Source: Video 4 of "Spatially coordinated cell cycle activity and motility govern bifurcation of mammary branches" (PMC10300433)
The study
The authors culture embryonic mouse mammary glands together with their surrounding mesenchyme and use live imaging and inhibitors to ask which cell behaviours underlie the lengthening of branches and the formation of new ones.

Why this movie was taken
It tests the role of cell proliferation. The explant comes from an E13.5 K14-Cre;R26R-mTmG embryo, cultured for 3 days before filming. Epithelial cells express membrane GFP (shown in grey); the mesenchyme is present but not shown by this marker. A single panel, labelled "MMC-treatment", shows 2D widefield epifluorescence images taken every 3 h for 93 h (clock printed in the frames). Mitomycin C (MMC, 1 µg/ml), used to block cell proliferation, was added at 45 h and then replaced with normal medium (removal at 47 h in the methods, 48 h in the caption). A separate movie shows a vehicle-treated control. Scale bar 100 µm.

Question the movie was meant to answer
How do the growth, shape and branching of the epithelium compare before and after MMC treatment?

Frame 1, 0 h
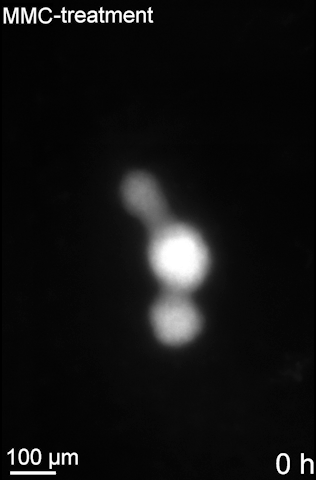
The embryonic mammary epithelium is just starting to branch: a compact rudiment has put out two buds into a mesenchyme that is present but unlabelled. K14-Cre has switched the epithelial cells to membrane GFP, and because widefield light sums through depth, the saturated central body, about 130 µm across, is probably the thickest cell mass, perhaps the original bud seen end-on. From one side a slender branch reaches out, its stalk narrower than its rounded tip. From the opposite side a broader lobe, over 100 µm wide, is joined by a short neck, and neither outgrowth has yet clearly split.

In this organ, mesenchymal signals such as FGFs and the surrounding matrix support outgrowth, while epithelial cells divide, move and rearrange beneath a basement membrane. New branches can come from tips that split or from buds on the sides of ducts. Division supplies cells, but migration and rearrangement could also lengthen a branch or reshape a tip without it.

Mitomycin C crosslinks DNA and so blocks proliferation; its addition at 45 h will test which of these behaviours need new cells. It also reaches the mesenchyme, so any effect need not be purely epithelial. For now the explant is untreated, and the hours to 45 h provide its own baseline.

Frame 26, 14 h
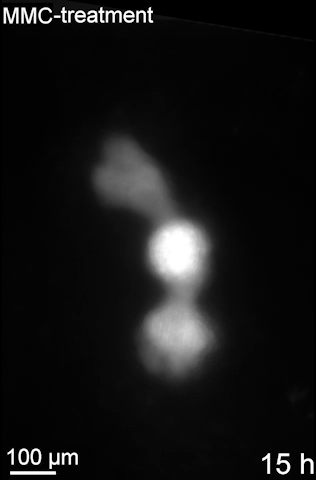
By 15 h on the printed clock, the untreated epithelium is both lengthening its branches and starting new ones. The slender branch extends by very roughly 80 µm. Its rounded tip first swells, flattens by about 12 h, then shows two bulges with a shallow cleft between them at 15 h, consistent with an early tip split, although one more frame of persistence would help.

The opposite lobe widens from about 120 to 170 µm. It turns angular by 6–9 h, with shoulders and a distal point, and by 15 h a dimmer, probably thinner bulge flanks that point. Its neck lengthens too, so the stalk is elongating as the tip expands.

The central body keeps its width, near 120 µm, and its saturated core ends within a few percent of where it began after a brief dip at 3 h. The branches are therefore not visibly draining it. Division probably supplies cells for the overall expansion, while local motility and rearrangement could shape the bulges; membrane GFP at this resolution cannot separate them.

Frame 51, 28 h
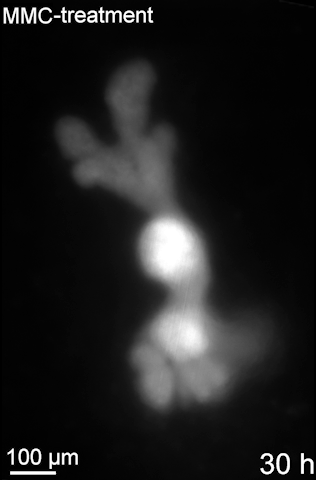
By 30 h, still before drug, the epithelium is branching in two ways. The shallow cleft at the slender branch's tip persists and deepens through 18–24 h, confirming the earlier split. Its daughters diverge and lengthen, the longer one's tip advancing roughly 160 µm since 15 h. From 27 h a new bud bulges from the parent stalk's flank near the fork, best read as lateral branching. A second bud on the other daughter sits just behind its tip and could be lateral or an unequal split. This arm now has four ends, and its outline has more than doubled in area. In other cultures of embryonic mammary gland, both routes are common and over 60% of branching events are lateral [PMC10959526].

The broad lobe also subdivides: clefts isolate one flanking bulge by 24 h and then notch the distal mass, while a blurred branch, probably out of the focal plane, extends sideways from about 21 h. Its bright core persists, probably where tissue is thickest or overlaps.

The central body does not shrink; its bright profile lengthens toward the neck, from about 135 to 155 µm. Simple emptying therefore cannot explain this expansion. Division probably adds most of the cells, with local motility or matrix remodelling perhaps shaping the clefts.

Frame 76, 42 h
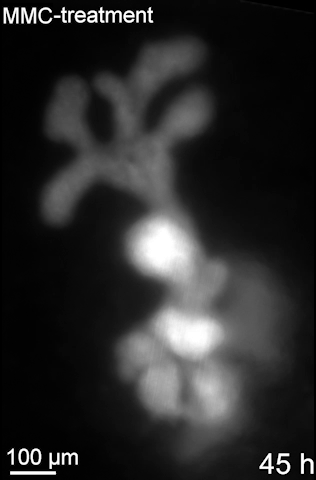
By 45 h, when the drug is due, the epithelium is still elongating and branching actively, giving a strong pre-treatment baseline: the slender arm's outline has grown by about 70% since 30 h. The lateral bud on its parent stalk becomes a club-tipped branch, advancing roughly 100 µm. The bud on the other daughter gains about as much and now matches its sibling, although equal growth afterwards does not settle whether it began as a tip split or a side bud. The longer daughter's tip bends as it advances, while a shoulder just behind it becomes a separate side branch from 36 h, giving this arm five ends.

The parent stalk slims from about 110 to 85 µm as the arm lengthens, so cells probably rearrange or move tipward as well as divide; widefield outlines cannot show which.

In the broad lobe, clefts further isolate the distal bulges, its bright core elongates sideways, and the out-of-focus branch enlarges and curves back beside the neck. A second blurred outgrowth pushes beyond the lobe's far end from about 42 h. The neck itself buds laterally from about 42 h, showing that an established duct can still initiate branches. None of this can yet be attributed to MMC.

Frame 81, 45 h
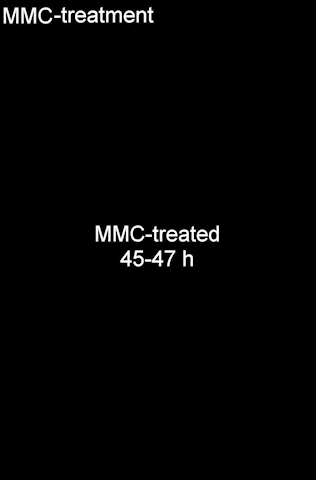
The explant is now being exposed to mitomycin C, but its response cannot be seen: the movie shows only an interval card, "MMC-treated 45–47 h", with no tissue. The card agrees with the methods on drug removal at 47 h. The last view of the gland, with five ends on the slender arm, a subdivided lobe and a young bud on the neck, is therefore the reference state.

From other work, activated mitomycin C crosslinks the two DNA strands, stalling replication and triggering checkpoint arrest. Crosslinks outlast washout, so a two-hour pulse can block division for much longer, although cells already past S phase may still divide, so the effect need not be immediate.

If branches mainly need new cells, growth should fade over the following hours; if motility and rearrangement suffice for a while, existing tips could keep advancing or reshaping. DNA damage may also cause cell death or impair the mesenchyme, so a later slowdown would need the vehicle control.

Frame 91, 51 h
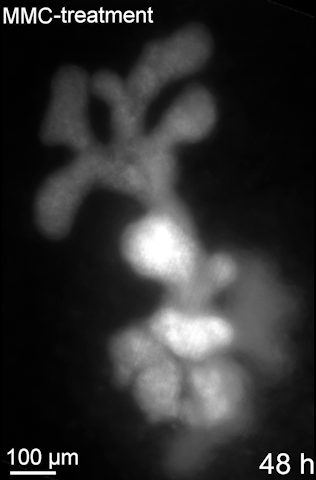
By 48 h on the printed clock, about an hour after mitomycin C washout, the epithelium has kept growing through the pulse. Compared with the 45 h view, most free ends of the slender arm have moved outward, several by roughly 20–25 µm, and the arm's outline is about a tenth larger, at least as large a step as in the 3 h before the drug. Slightly sharper focus may add a little. All five ends persist with smooth, rounded outlines, and there is no obvious fragmentation, although widefield imaging would miss scattered dying cells.

The neck's young bud has rounded into a knob, roughly 60 µm across, on a short stalk. The broad lobe's bright core also pushes a rounded end sideways, another bud in the making. One slender-arm branch has a broad, angular end, its flank corner already hinted at by 45 h, perhaps the start of a split or side bud.

The DNA crosslinks are probably already blocking replication, but tissue shape would lag behind: existing cells remain, and some past S phase may still divide. There is thus no immediate effect on outgrowth, and this frame is the post-drug starting point.

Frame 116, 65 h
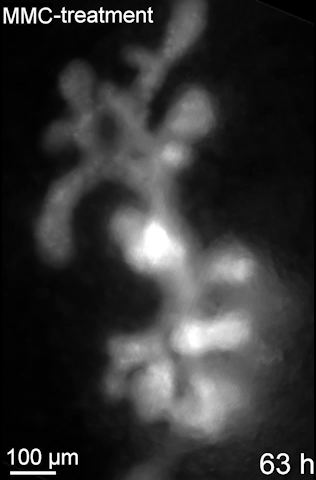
By 63 h, about 16 h after washout, the epithelium is still making branches but has almost stopped gaining area. The slender arm's outline, which had grown by about 70% in the last 15 h before drug, rises only about 5% after 48 h, with the break visible by 51 h. Part of one tip leaves the field, but the plateau precedes that. Ends still advance: the branch curling back toward the central body gains roughly 60 µm, and the farthest tip at least as much, while the club-shaped branch barely moves. Their stalks slim from about 65 to 50 µm, as expected if cells rearrange or move forward without full replacement by division.

New branches still arise. The angular corner becomes a side bud by 51 h, another bud emerges behind the farthest tip, and a third appears on the parent stalk from about 54 h. The neck bud enlarges, the central body pushes out a side lobe as its saturated core shrinks, and from 54 h a cleft divides the broad lobe's bright core into two bulges. Meanwhile the short side branch that arose at 36 h shortens to a nub.

Branching thus outlasts MMC exposure, probably through motility and local remodelling. In mammary organoids, too, blocking proliferation once the epithelium is multilayered still permits branching [PMC10112963]. Arrest itself is not visible, and residual divisions may contribute.

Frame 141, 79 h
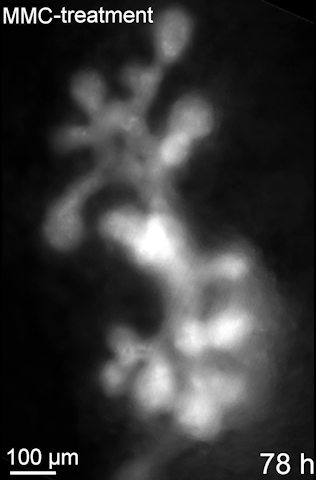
By 78 h, about 31 h after washout, elongation of the slender arm has given way to retraction. Its farthest tip, beyond the field at 63 h, comes back into view as a rounded bulb by about 72 h. The branch curling toward the central body withdraws by roughly 25 µm, and its sibling with the side bud by about 30 µm; the club-shaped end moves inward too. Because these ends converge from different directions while the central body stays put, drift is unlikely.

One branch is lost outright. The short side branch that had shrunk to a nub by 63 h merges into the tissue at its base by about 75 h, and the gap it bordered nearly closes. Shortening, fusion with the neighbouring branch or overlap in depth could each explain this.

The epithelium still reshapes: the curling branch becomes a bulb on a stalk about 40 µm wide, the central body's side lobe extends slightly, and clefts sharpen between the broad lobe's bulges. The bud near the fork elongates, partly overlapping its club-shaped neighbour.

Existing cells can probably still rearrange and sharpen clefts, but no longer sustain elongation. Cell loss from DNA damage, epithelial tension or contraction of the drug-exposed mesenchyme could explain the retraction; this marker cannot distinguish them.

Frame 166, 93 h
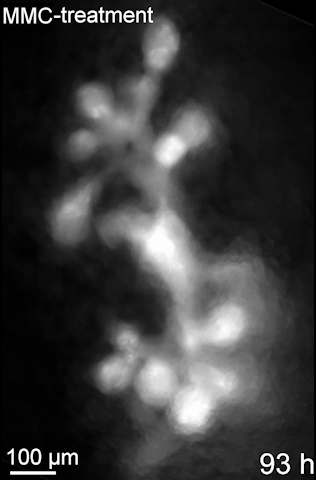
By 93 h, about 46 h after washout, the epithelium is rounding up and losing reach rather than branching. The slender arm's farthest tip withdraws by roughly 35 µm since 78 h, and the branch curling toward the central body, its sibling and the sibling's side bud each by about 20–30 µm, gradually, again converging on the fork. Their ends become compact bulbs on thin, dim stalks, while the bud near the fork rounds without lengthening. The bulb on the curling branch itself becomes smaller, so tissue withdrawn from its stalk is not visibly enlarging it. I see no clear new branch.

The neck bud fades from a distinct knob to a diffuse haze by about 87 h, through regression or loss of focus. The central body's side lobe thins and dims, reversing its earlier extension. In the broad lobe, some bulges become rounder and more separate, and one small bud shrinks.

Remaining cells probably still cohere and remodel through adhesion and tension, sharpening clefts without adding tissue. Across the movie, branching outlasts MMC for a while but sustained growth does not, consistent with a need for proliferation. Ageing alone is a weaker explanation, because the separate vehicle-treated gland keeps expanding to 93 h; cell death and mesenchymal damage remain open.

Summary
The mammary epithelium grows as a cohesive tree inside mesenchyme. Division supplies cells, while migration, rearrangement and matrix remodelling probably shape tips and clefts. At 0 h a compact body carried one slender branch and one broad lobe. The slender tip split by 15–24 h, and side buds arose on established stalks from 27 h. By 45 h this arm had five ends, the lobe had subdivided, and the neck was budding.

Mitomycin C was present from 45 to 47 h, and the tree still grew between the 45 and 48 h views. The slender arm's outline, up about 70% from 30 to 45 h, then levelled off by 51 h. Until about 63 h some tips still advanced, side buds appeared and the lobe's core divided, but stalks thinned and a short side branch shrank. That branch was lost by about 75 h, and by 78 h several tips were retracting toward the fork. By 93 h fingers had become rounded bulbs on thin, dim stalks and the neck bud had faded. Existing cells therefore could probably still remodel the tissue, but sustained outgrowth failed.

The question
The movie answers the descriptive question clearly and the causal one only partly. Before treatment the epithelium expanded, elongated and branched repeatedly, by tip splitting and side budding. After treatment, area gain stopped first (by 51 h), branching and uneven elongation lasted until about 63 h, and retraction and rounding followed. The 30, 48, 63 and 93 h frames show this best. The vehicle-treated gland in the companion movie roughly doubled its outline between 48 and 93 h and kept branching, whereas this gland's rose by only about 10–20%, depending on how much blurred light is counted. That argues against ageing or handling alone, although the control began at an earlier stage and each condition is one explant. The result fits a need for proliferation in sustained growth, with branch formation outlasting the drug; in mammary organoids, branching likewise survives a proliferation block imposed once the epithelium is multilayered [PMC10112963]. Without a division or death marker, arrest is not shown and toxicity or mesenchymal damage is not excluded.

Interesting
1. Stalks thinned from 48 h, and fingers became bulbs between 63 and 93 h. Cells may gather into tips by adhesion and tension, or stalk cells may be lost preferentially; one bulb shrank late, so gathering alone is not enough. I am confident of the shape change but not the cause. Confocal tracking with a cleaved caspase-3 reporter, and myosin inhibition after MMC, would separate these.

2. Several ends of the slender arm retracted toward the fork while the central body stayed put, and one side branch disappeared. The mesenchyme may contract, or the epithelium may pull itself in. I am sure of the retraction, unsure of its source. Labelling the mesenchyme, laser-cutting stalks, and recombining MMC-treated with untreated tissues would test this.

3. The central body's saturated core was largest at 21–30 h, had already shrunk by about a fifth at 45 h before any drug, and lost about another quarter from 48 to 63 h as a side lobe emerged. It could be a cell reserve drawn on during outgrowth, but the shrinkage cannot be tied to MMC. My confidence is low, because flattening, focus or cell death could look alike. Photoconverting central cells and measuring volume in 3D, with and without MMC, would test it.

